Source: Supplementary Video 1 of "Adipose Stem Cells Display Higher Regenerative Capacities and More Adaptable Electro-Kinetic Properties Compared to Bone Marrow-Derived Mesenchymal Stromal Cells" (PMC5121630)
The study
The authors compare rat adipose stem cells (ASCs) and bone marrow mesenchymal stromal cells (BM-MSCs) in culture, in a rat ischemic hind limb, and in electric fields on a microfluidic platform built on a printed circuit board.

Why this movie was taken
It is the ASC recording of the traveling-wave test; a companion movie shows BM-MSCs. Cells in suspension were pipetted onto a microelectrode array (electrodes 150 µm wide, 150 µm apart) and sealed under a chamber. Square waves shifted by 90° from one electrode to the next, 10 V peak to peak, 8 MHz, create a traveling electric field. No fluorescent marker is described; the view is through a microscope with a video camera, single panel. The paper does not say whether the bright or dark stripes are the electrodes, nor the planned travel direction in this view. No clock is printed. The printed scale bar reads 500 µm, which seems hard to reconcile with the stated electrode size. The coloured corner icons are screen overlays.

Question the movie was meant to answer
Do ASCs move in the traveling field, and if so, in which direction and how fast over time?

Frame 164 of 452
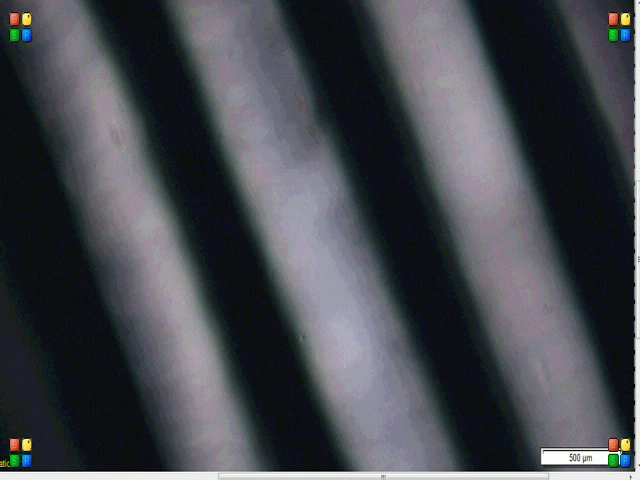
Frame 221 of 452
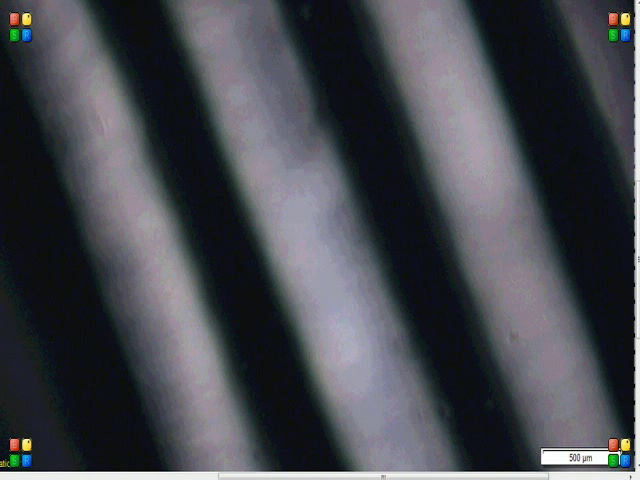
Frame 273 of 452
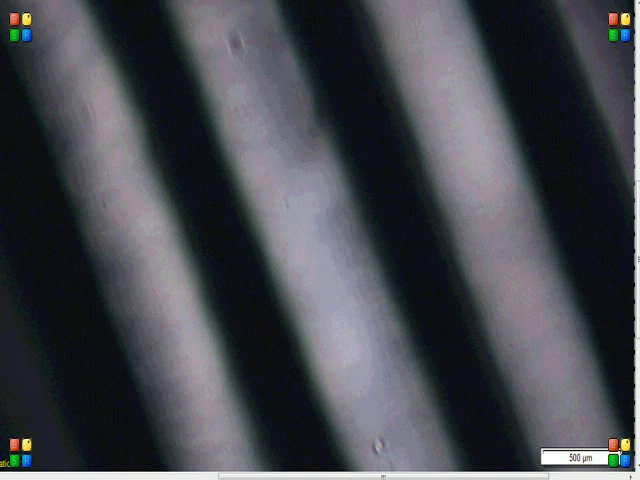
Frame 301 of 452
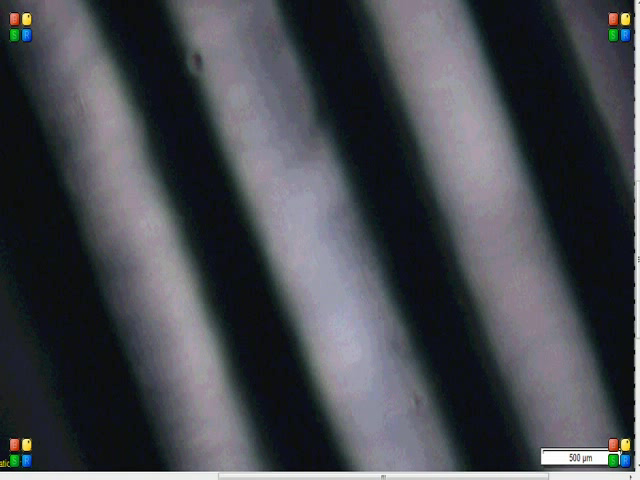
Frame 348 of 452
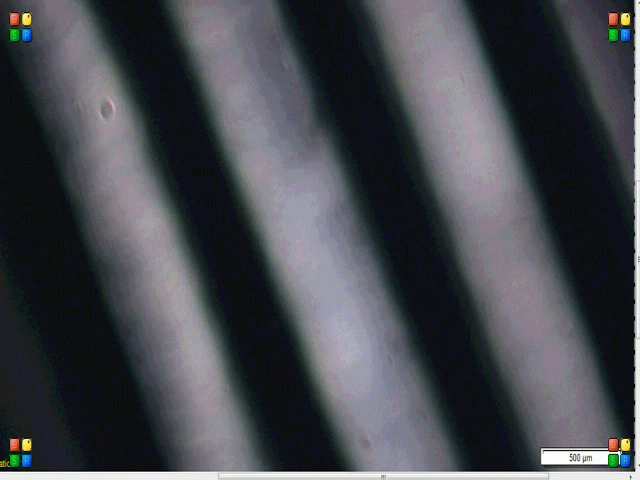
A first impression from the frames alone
A blurred body travels backwards, sharpens as it stops, then returns with the main stream. Seen: a pale, diffuse body moves against the ASC heading, shrinks and sharpens while slowing at the stripe boundary, then crosses back. Other blurred bodies also run backwards (frames 239-299), some faster than the second ASC-sized body, while sharper bodies move forward. Inference: opposed layers of a circulating flow explain direction, focus and the stop together. A cell sinking from a return stream into the near-surface stream would do this. A travelling-wave force whose sign changes with height or near an electrode edge is an alternative. A population mean at one focal plane would hide the return stream and bias any reported direction or speed.

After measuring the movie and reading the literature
Blurred cells drift against the sharp cells
In two movies of stem cells on striped electrodes, cells drift both ways at once, and in the bone-marrow movie the blurred ones mostly go one way (34 of 44) and the sharp ones the other (68 of 74), so the direction of one followed cell may not be a property of its cell type; what drives the two streams is untested.

What is missing comes first: nothing here measures height, there are no tracer beads, and there is no field-off or reversed-phase movie. The cause of the counter-motion is therefore untested.

The motion itself is real. One pale, wide body enters at frames 190-192, runs against the ASC stream at about 3.3 px/frame, stops near 228 by a stripe edge and returns at about 2.25 px/frame. Its radius falls from 8-9 to 4.3 px as it stops, and a parabola fits far better than a line (5.1 versus 24.6 px). It is visible in raw frames while the stripes stay fixed. A second body also goes out and back, but it fades at the turn and does not sharpen, so sharpening is seen in 1 of 2 turns. With the very diffuse fast bodies, at least four bodies run backwards; these were found by eye, and automatic tracking misses most of them.

The counted test is the BM-MSC movie. Both directions are present in 299 of 300 frames. Broad images make up 34 of 44 downward but 6 of 74 upward tracks; after merging duplicates, 23 of 31 and 3 of 52. A displaced control showed that faint objects look broad by noise alone, but the difference survives matching for contrast: 134.5 versus 44 px, p 2e-7. An earlier sharpness ratio pointed the other way and was discarded as noise-dominated.

Two opposed layers at different heights is the best reading (about 70%), and circulating liquid the likeliest driver (about 50%). That the main body turned by sinking is weaker (about 35%): only 18 of 44 BM downward tracks accelerate toward the main stream, and candidate turns go both ways, six and five, though unverified. An electric force that changes sign with height or near edges remains a serious rival, because both ASC turns lie near the same stripe edge; fading over dark stripes may explain part of that.

The paper reports an ASC reversal over time, one negative bar at 5 s, and says BM-MSCs always moved as planned. It does not describe two coexisting streams. Non-zero speeds at '0 MHz' are unexplained. Backflow and vortices above AC electrodes are well known (also 39), as is a trapping force that reverses with height. What is left is a new instance and a caution, limited to these two recordings: the sign and speed of one followed cell may depend on its layer, and need height-resolved tracking, tracers and a field-off control.

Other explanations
1. Travelling-wave force changing sign with height or at an electrode edge (about 30%). For: 2 of 2 ASC turns lie within about 10 px of the bright-stripe edge (u 43-48); a trapping force can reverse with height (PMC7143223). Against: the most blurred bodies are the fastest, and electrode forces should weaken away from the board. Edge pinning may be partly optical: T2 fades there.
2. Rolls locked to electrodes (about 20%, overlapping with 1 and circulation). For: edge turns; candidate turns both ways in BM. Against: ASC forward bodies cross several stripes; T4-T5 may be one return body crossing a dark stripe.
3. Cell response to switching on, as in the paper (<5% for this event). Against: both directions coexist; turns at different times (about 228, 284).
4. Compression, drift, shadow or mirror image (<3% for T1). Against: zero shift; a shadow should follow its own cell; T1 seen in raw frames. For faint broad BM objects, noise inflates area (a check control).
5. Debris or another cell class (10%): true size cannot be separated from blur.

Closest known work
Nearest opened: PMC6915365 (AC electrothermal review, passages). Same: travelling-wave pumping, microvortices, backflow and flow reversal above electrode arrays. Differs: no stem cells, no direction-by-focus counterstream. What is left as new is only this instance: counted opposed streams in these two movies, and the caution for single-cell speeds.
PMC5121630 (source, opened): ASC reversal in time, not coexisting streams.
PMC12514429 (opened at passages): vortices imaged with beads; opposing electrodes, low-frequency electroosmosis.
PMC7143223 (opened at passages): height-dependent forces on cells; a trapping force that reverses with height in an electrorotation chamber.
PMC5991112, PMC6190253, PMC10145383: not opened, abstracts only (U-turns under changing frequency; travelling-wave electrothermal vortex; multiphase pump).

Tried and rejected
Automatic ASC census: misses faint bodies, including T1. High/low-frequency sharpness ratio: no ASC difference (p 0.76); in BM it went the other way (upward tracks scored less sharp, 0.64 versus 0.76, p 0.001); I judged it dominated by noise in faint objects and replaced it with aligned-average area. That area measure is itself inflated for faint objects (displaced control), hence peak matching. Direction-resolved power spectrum: no output. Apparent turn at u about -150: weak, at the image edge. F1: track badly localised (radius about 10). Post-jump segment: too few objects. The 11 automatic BM turns: unverified, not counted as reversals. Physical speed: no clock, scale bar conflicts with electrode pitch; about 1.7 um/px only if the 175 px repeat is 300 um.

